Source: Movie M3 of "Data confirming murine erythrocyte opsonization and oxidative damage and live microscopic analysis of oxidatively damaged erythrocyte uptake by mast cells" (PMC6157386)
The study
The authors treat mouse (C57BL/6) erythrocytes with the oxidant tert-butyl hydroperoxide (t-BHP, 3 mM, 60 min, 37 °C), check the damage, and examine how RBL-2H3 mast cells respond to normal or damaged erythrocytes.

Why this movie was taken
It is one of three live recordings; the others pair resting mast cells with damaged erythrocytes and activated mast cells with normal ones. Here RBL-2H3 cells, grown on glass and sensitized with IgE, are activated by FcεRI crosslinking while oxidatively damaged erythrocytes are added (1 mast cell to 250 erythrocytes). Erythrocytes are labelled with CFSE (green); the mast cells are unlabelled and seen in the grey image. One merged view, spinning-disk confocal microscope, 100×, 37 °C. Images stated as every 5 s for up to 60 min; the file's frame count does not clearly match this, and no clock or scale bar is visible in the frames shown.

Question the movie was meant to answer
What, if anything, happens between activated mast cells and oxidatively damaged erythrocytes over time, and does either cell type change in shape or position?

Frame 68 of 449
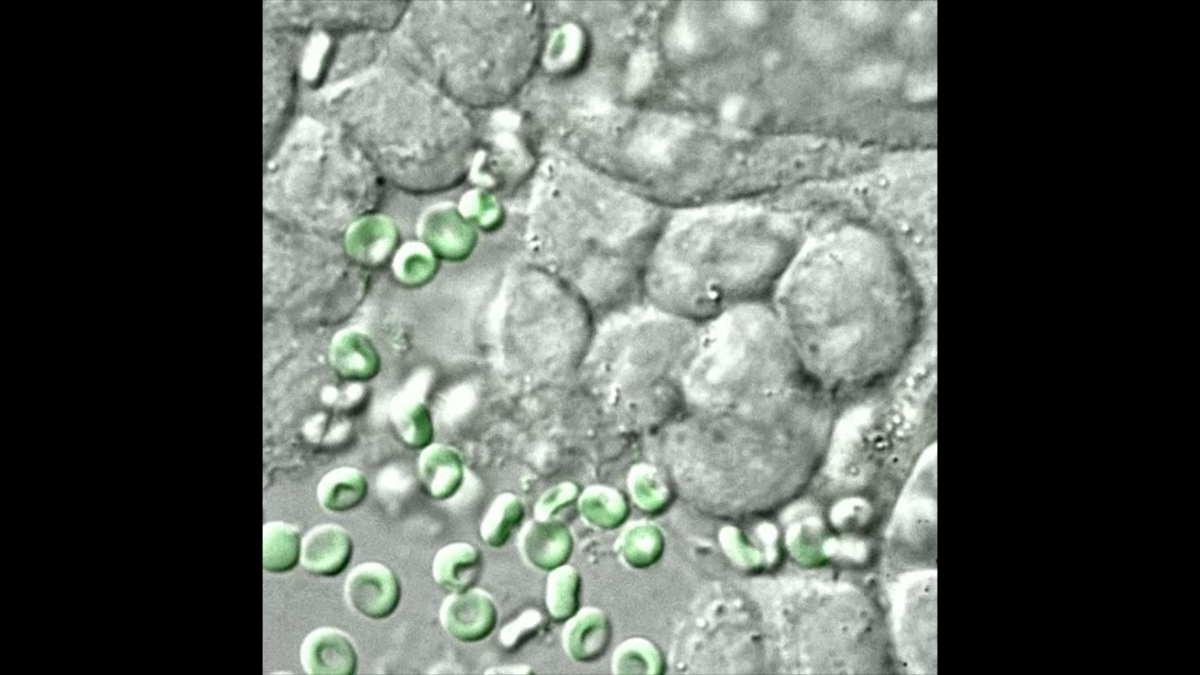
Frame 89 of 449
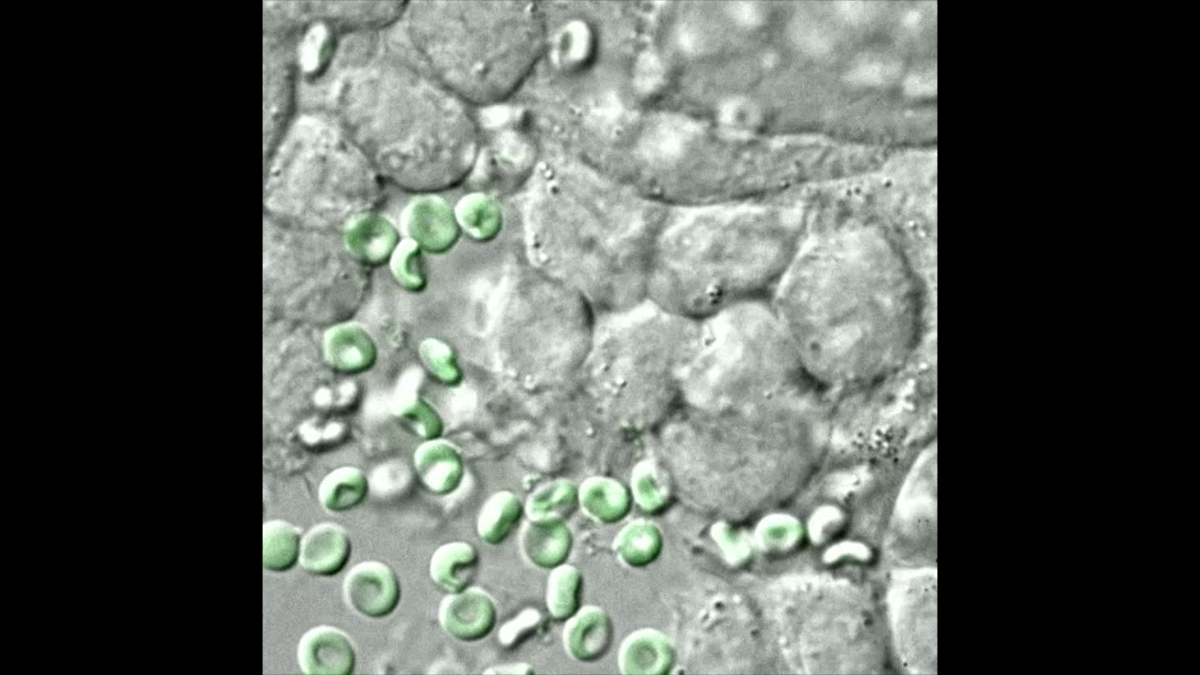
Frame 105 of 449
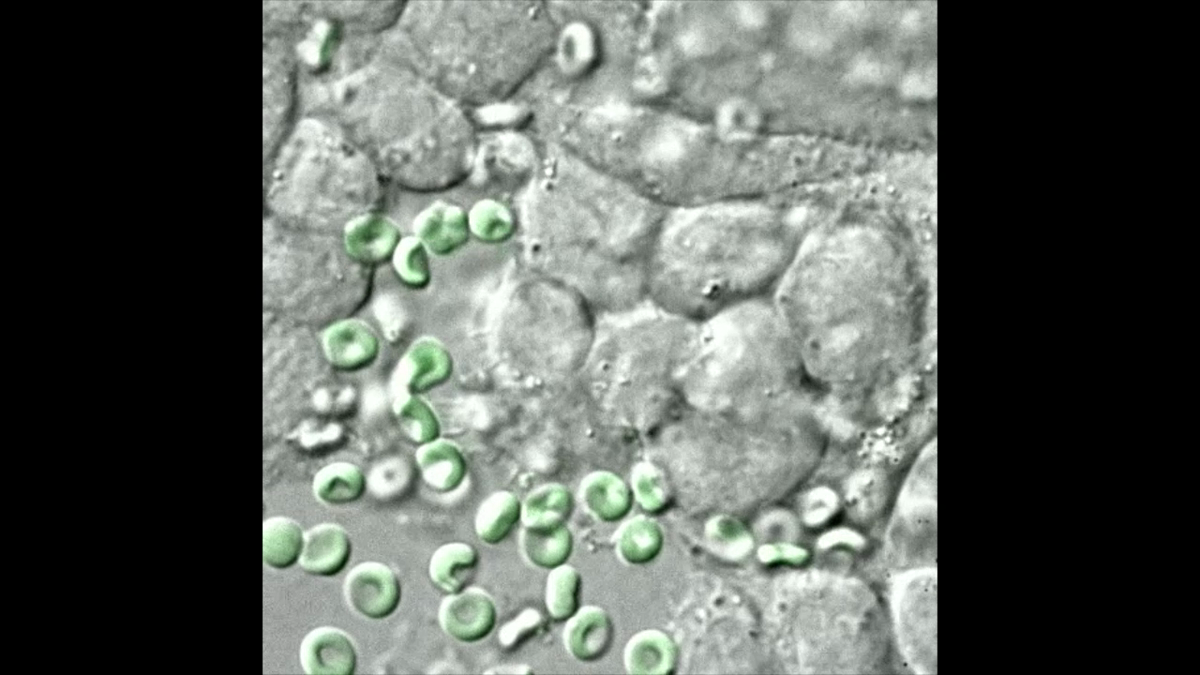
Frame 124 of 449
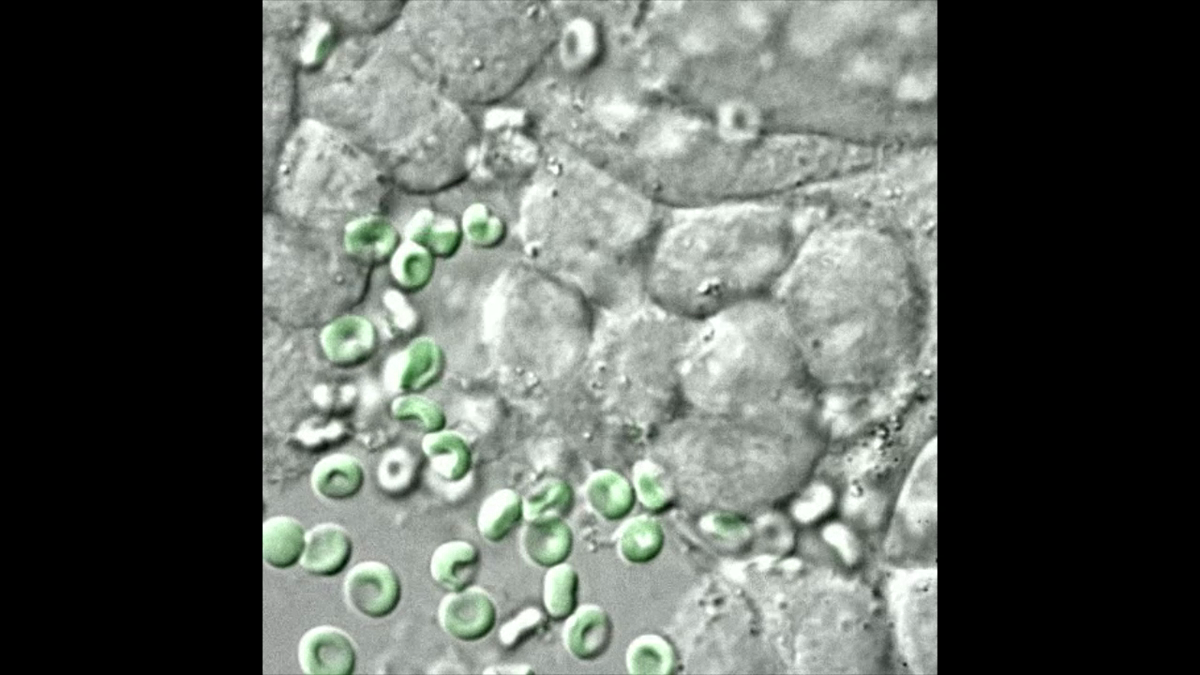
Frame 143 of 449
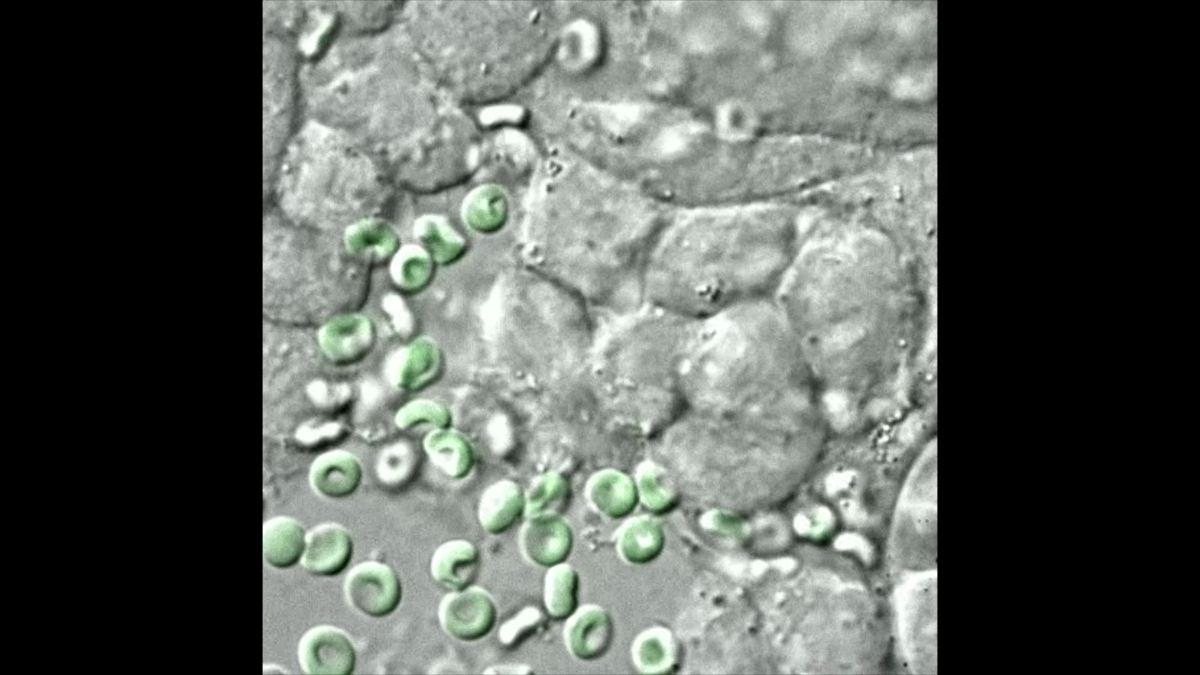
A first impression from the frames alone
Erythrocytes in contact creep toward the nearest mast cell group, while bare-glass erythrocytes stay fixed. Seen across the sheets: two erythrocytes beside the left group shift slowly toward it by about half an erythrocyte diameter, mostly before about frame 240, then stop. Erythrocytes at the cluster's lower margin shift up and inward, the other way along the horizontal axis. Discs on bare glass hardly move, so stage drift cannot explain opposite displacements. Established: retrograde actin flow can carry particles bound to a cell surface toward the cell body. Inference: these cells may be attached to thin mast cell lamellae and pulled centripetally, a form of capture without engulfment that the notes' 'jostled' reading misses. Crowding by newly arrived erythrocytes is the main rival.

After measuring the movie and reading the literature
Some red cells drift inward near mast cells
In one recording, 5 of 12 tracked damaged red blood cells near activated mast cells moved 3 to 5.5 micrometres (half to one red-cell width), mostly toward the mast cells, and stopped, against 0 of 9 on bare glass; some seem to move with a mast cell edge, but the cause was not tested.

Do damaged erythrocytes beside activated mast cells creep inward while those on glass stay fixed? Some do. Of 12 tracked erythrocytes near mast cells, 5 moved at least 20 px (2.7 to 5.5 um) between frames 90 and 300; none of 9 on glass did. Four of the five headed for the nearest mast cell. Their paths were fairly straight and without jumps, and they were 90% complete by frame 278. The file repeats every fifth frame and spans about 30 minutes at the stated interval. Opposite headings rule out stage drift.

Much goes against the general wording. Seven of the 12 moved less than 20 px. Two of the three tracked lower-margin cells moved 9 to 12 px, mainly sideways; another cell moved away. Three discs on glass moved 7 to 11 px, also toward mast cells. Two movers began well outside any visible cell body, so contact is not established.

The mechanism is untested: there is no membrane or actin marker, inhibitor or inert bead. One indirect test was possible. A debris patch on a dark line, read as a mast cell margin, moved 26 to 28 px. Its steps matched all five tracked left-side erythrocytes better than a time-shift null (r 0.56 to 0.94), but none of six other near-mast erythrocytes and none of six glass discs. I therefore infer that the left-side cells were carried by, or attached to, a locally moving margin. The test has only seven independent steps and a grouping made afterwards, and some direct left-side pairs did not match over the longer window. Spacing between two of these cells doubled, so it was not a rigid sheet. The cause for C2 and M1, two of the larger movers, is open.

Crowding fits poorly where measured, since rear gaps widened for two movers. Towing between erythrocytes found no step support. Local flow is not excluded, given the small inward shifts on glass.

The other two movies show no clear repeat: 0 of 2. Resting cells gave a median shift of 3.6 px, mostly from erythrocytes on glass; normal erythrocytes jostled in packed sheets. Neither shows whether activation or damage matters.

Fig. 7 shows this field and labels these neighbourhoods as interaction, uptake and engulfed, but the paper reports no movement. Inward carriage of bound beads and viruses is long known. What remains is a modest, single-field case of a known kind.

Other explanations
1. Pushing by new arrivals (about 10%). For: the region fills; M1 touches M2. Against: rear gaps widen, L2-B1 62 to 81 px, M1-B3 65 to 104 px; no pusher seen. Rear gaps were not measured for L1 or C2.
2. Erythrocyte-erythrocyte tow (about 12%). For: M1, M2 and B5 touched, B5 rose 11 px; C1n-C2 spacing stayed 52 to 60 px. Against: M1-B5 and C1n-C2 steps do not beat the null (0.29 against 0.44; 0.42 against 0.44).
3. Local flow or settling (about 13%). For: some cells were settling; three glass discs also shifted 7 to 11 px toward mast cells; it could also give shared steps. Against: opposite headings; L2 and M1 were in focus and nearly still before starting.
4. Tipping read as translation (about 8%). For: L1 and M1 unfold, and L1's shift is the smallest (22 px). Against: L2 stayed a dimpled disc; 35 to 45 px is too large.
5. Drift or file artefact (about 2%). Against: checks.

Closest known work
Nearest opened: PMC5299216 (passages): beads bound to the fibroblast lamellipodium are carried toward the nucleus by retrograde actin flow. Same: small object moving inward on or at a cell edge. Differs: 3T3 cells, beads placed by optical trap, inhibitors used. 
PMC2518865 (passages): virus particles carried along filopodia and retraction fibres to the cell body; 55 nm cargo, HeLa cells. 
PMC8053999 (not opened, abstract opening only): macrophages fold fungal hyphae. 
PMC6157386 (source, read): uptake of damaged erythrocytes, no motion analysis. Its companion (Immunology Letters 2018, 199:23-35) was not available.
Left as new: only the cell pair and the whole-erythrocyte cargo, in one field, without a shown mechanism.

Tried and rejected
Slow-updating templates drifted within cells and lost B8; replaced, with a centroid check. Position correlation with the margin was rejected because a near-still glass disc gave 0.93. A single margin pulling all five movers was rejected: C2 and M1 fail the step test. Towing of B5 by M1 found no step support. Kymographs show smooth inward motion, but DIC shading prevents a clean edge trace. Searches found no paper on mast cells towing erythrocytes.

